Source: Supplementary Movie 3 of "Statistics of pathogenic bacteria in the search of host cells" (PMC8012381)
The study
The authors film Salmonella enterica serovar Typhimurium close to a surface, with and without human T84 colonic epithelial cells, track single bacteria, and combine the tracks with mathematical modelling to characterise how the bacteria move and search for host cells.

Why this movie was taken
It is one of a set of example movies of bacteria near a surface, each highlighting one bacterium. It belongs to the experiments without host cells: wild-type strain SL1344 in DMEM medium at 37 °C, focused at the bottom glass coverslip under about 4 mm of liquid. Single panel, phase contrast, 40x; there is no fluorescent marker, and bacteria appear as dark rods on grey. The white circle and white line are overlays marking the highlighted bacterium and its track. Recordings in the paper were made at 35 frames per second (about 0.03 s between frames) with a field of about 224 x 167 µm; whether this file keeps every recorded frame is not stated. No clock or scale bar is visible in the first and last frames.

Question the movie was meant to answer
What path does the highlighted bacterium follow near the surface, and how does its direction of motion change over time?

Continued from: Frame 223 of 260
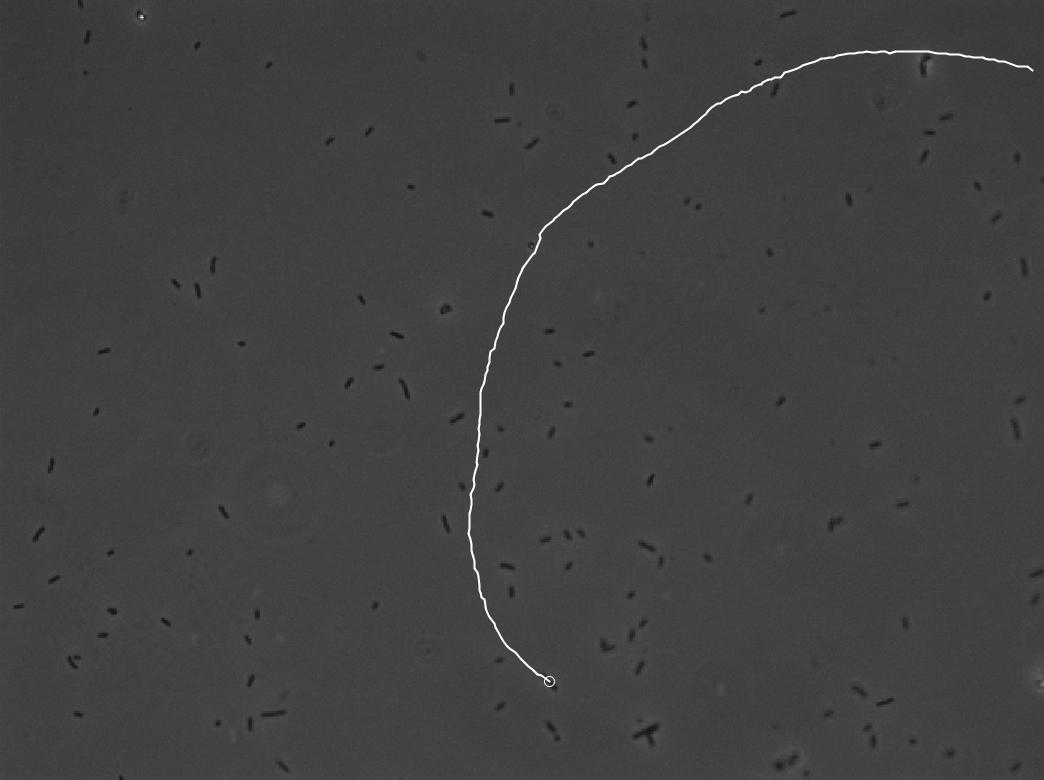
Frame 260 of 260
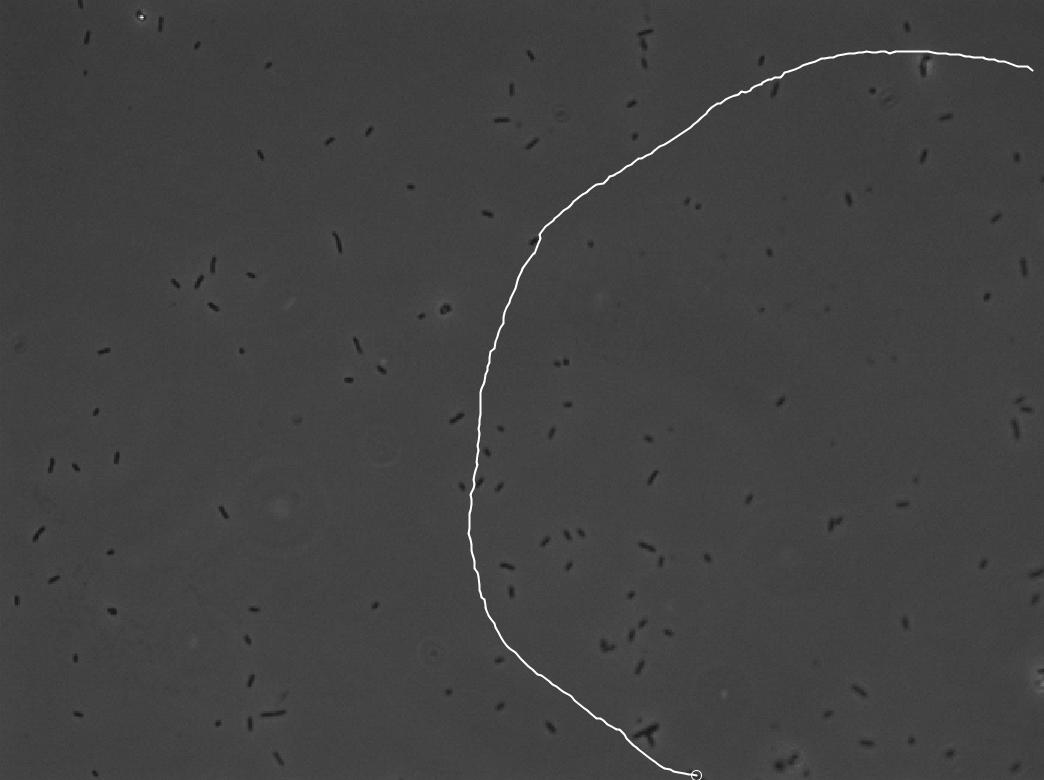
The highlighted *Salmonella* finishes its run still swimming, its flagella carrying it about 38 µm (1 µm per frame, or roughly 36 µm/s if every recorded frame is kept) to the field's edge. The tight 40 µm arc did not persist: the cell first swam nearly straight for about 15 µm. It then ran almost head-on into the near end of a stationary clump lying ahead and slightly to its left. As its leading pole came within about a micrometre, it swerved right by about 15°, slid past, then turned left by about 35°. Steric or hydrodynamic deflection is likely, though a brief motor switch could look similar.

Over about 260 µm the cell reversed its heading, about 180° left, through gradual bending and small local deflections, without a visible stop. Most swimmers around it still curve the other way (14 of 20 followed here turned right), so wall drag alone does not account for its left turn; noise, encounters and some property of this cell remain possible. The run is a broad surface sweep rather than a fixed circle. The obstacle skirted earlier is still flickering between rod and dot in place, supporting a spinning, tethered cell.

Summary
Wild-type *Salmonella* swim when proton-driven motors turn their flagella into a bundle that pushes the body. Near glass, drag on the counter-rotating body and bundle is known to bend runs into arcs. The highlighted cell swam continuously for 260 frames, about 7.4 s if all 35 frames per second are kept, covering roughly 260 µm at about 1 µm per frame (36 µm/s). These figures resemble published near-surface runs of *Salmonella* on glass, about 30 µm/s with medians of 6.3 s and 221 µm (PMC3406100). It curved gently left, slowed to about 29 µm/s around frames 51–82 while and after skimming a stationary rod, then swerved left on meeting a tethered cell at about frames 121–128. It straightened toward frame 183, turned more tightly by frame 223 as another swimmer passed close by, straightened again, and sidestepped a clump before reaching the field's edge. No stop, reversal or clear tumble appeared. Most other swimmers curve the opposite way: about three quarters of the tracks long enough to judge (43 of 57) turn right. The shared wall effect here is therefore probably rightward, and this cell's leftward path is an exception whose cause is not shown. Many other cells stayed attached, and a few of them spun or pivoted in place.

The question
The movie answers the path clearly for this one cell. It entered at the right edge, swept a broad, open, leftward (counterclockwise) arc and left at the bottom edge, ending 168 µm from its start with its heading roughly reversed. The turn accumulated mostly gradually: about 30° by frame 50, about 100° by frame 183 and about 155° by frame 223 (tightest radius near 40 µm). Sharper local changes occurred near frames 121–128 and 239–245, the latter swinging right before a further left turn. The cause is not settled: rotational diffusion, contact, an uneven bundle, a different height and brief motor switching cannot be separated. Prevailing wall drag alone is a poor explanation, because it should turn the cell the other way.

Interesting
1. Left- and right-turning swimmers share one surface, but unequally. A companion recording of the same field shows the same excess (43 of 51 tracks turn right), and earlier work found "right-handed" *Salmonella* tracks on glass (PMC3406100). Left-turners may swim farther from the glass, meet local slip, which can reverse the sense in simulations of *E. coli* (PMC4438609), or be the noisy tail of one population (rightward excess: fairly confident; reasons: low confidence). Measuring each cell's height and testing whether its handedness persists would separate these.

2. The skirted obstacle flips between dot and tilted rod with a cycle near three frames, and other cells pivot more slowly in place. They are probably attached by a flagellum or pole with motors still turning (fairly confident). High-speed imaging and a paralysed *motA* mutant would test this.

3. The swimmer swerved when its leading pole met the tethered cell and the clump almost head-on, but passed others at about 2 µm, one of them pivoting, almost undeflected. Redirection probably depends on approach angle more than on proximity (moderate to low confidence). Many encounters scored by impact distance, using smooth-swimming *cheY* mutants and immobilised obstacles, would separate this from motor switching.

4. The cell showed no clear tumble for about 7 s. Solid surfaces suppress tumbling in *E. coli*, yet its mean run near a wall in still fluid is only about 2 s (PMC5082759), so this run is long even so, unless small tumbles were missed (moderate). Labelled flagella imaged near and far from glass would test it.

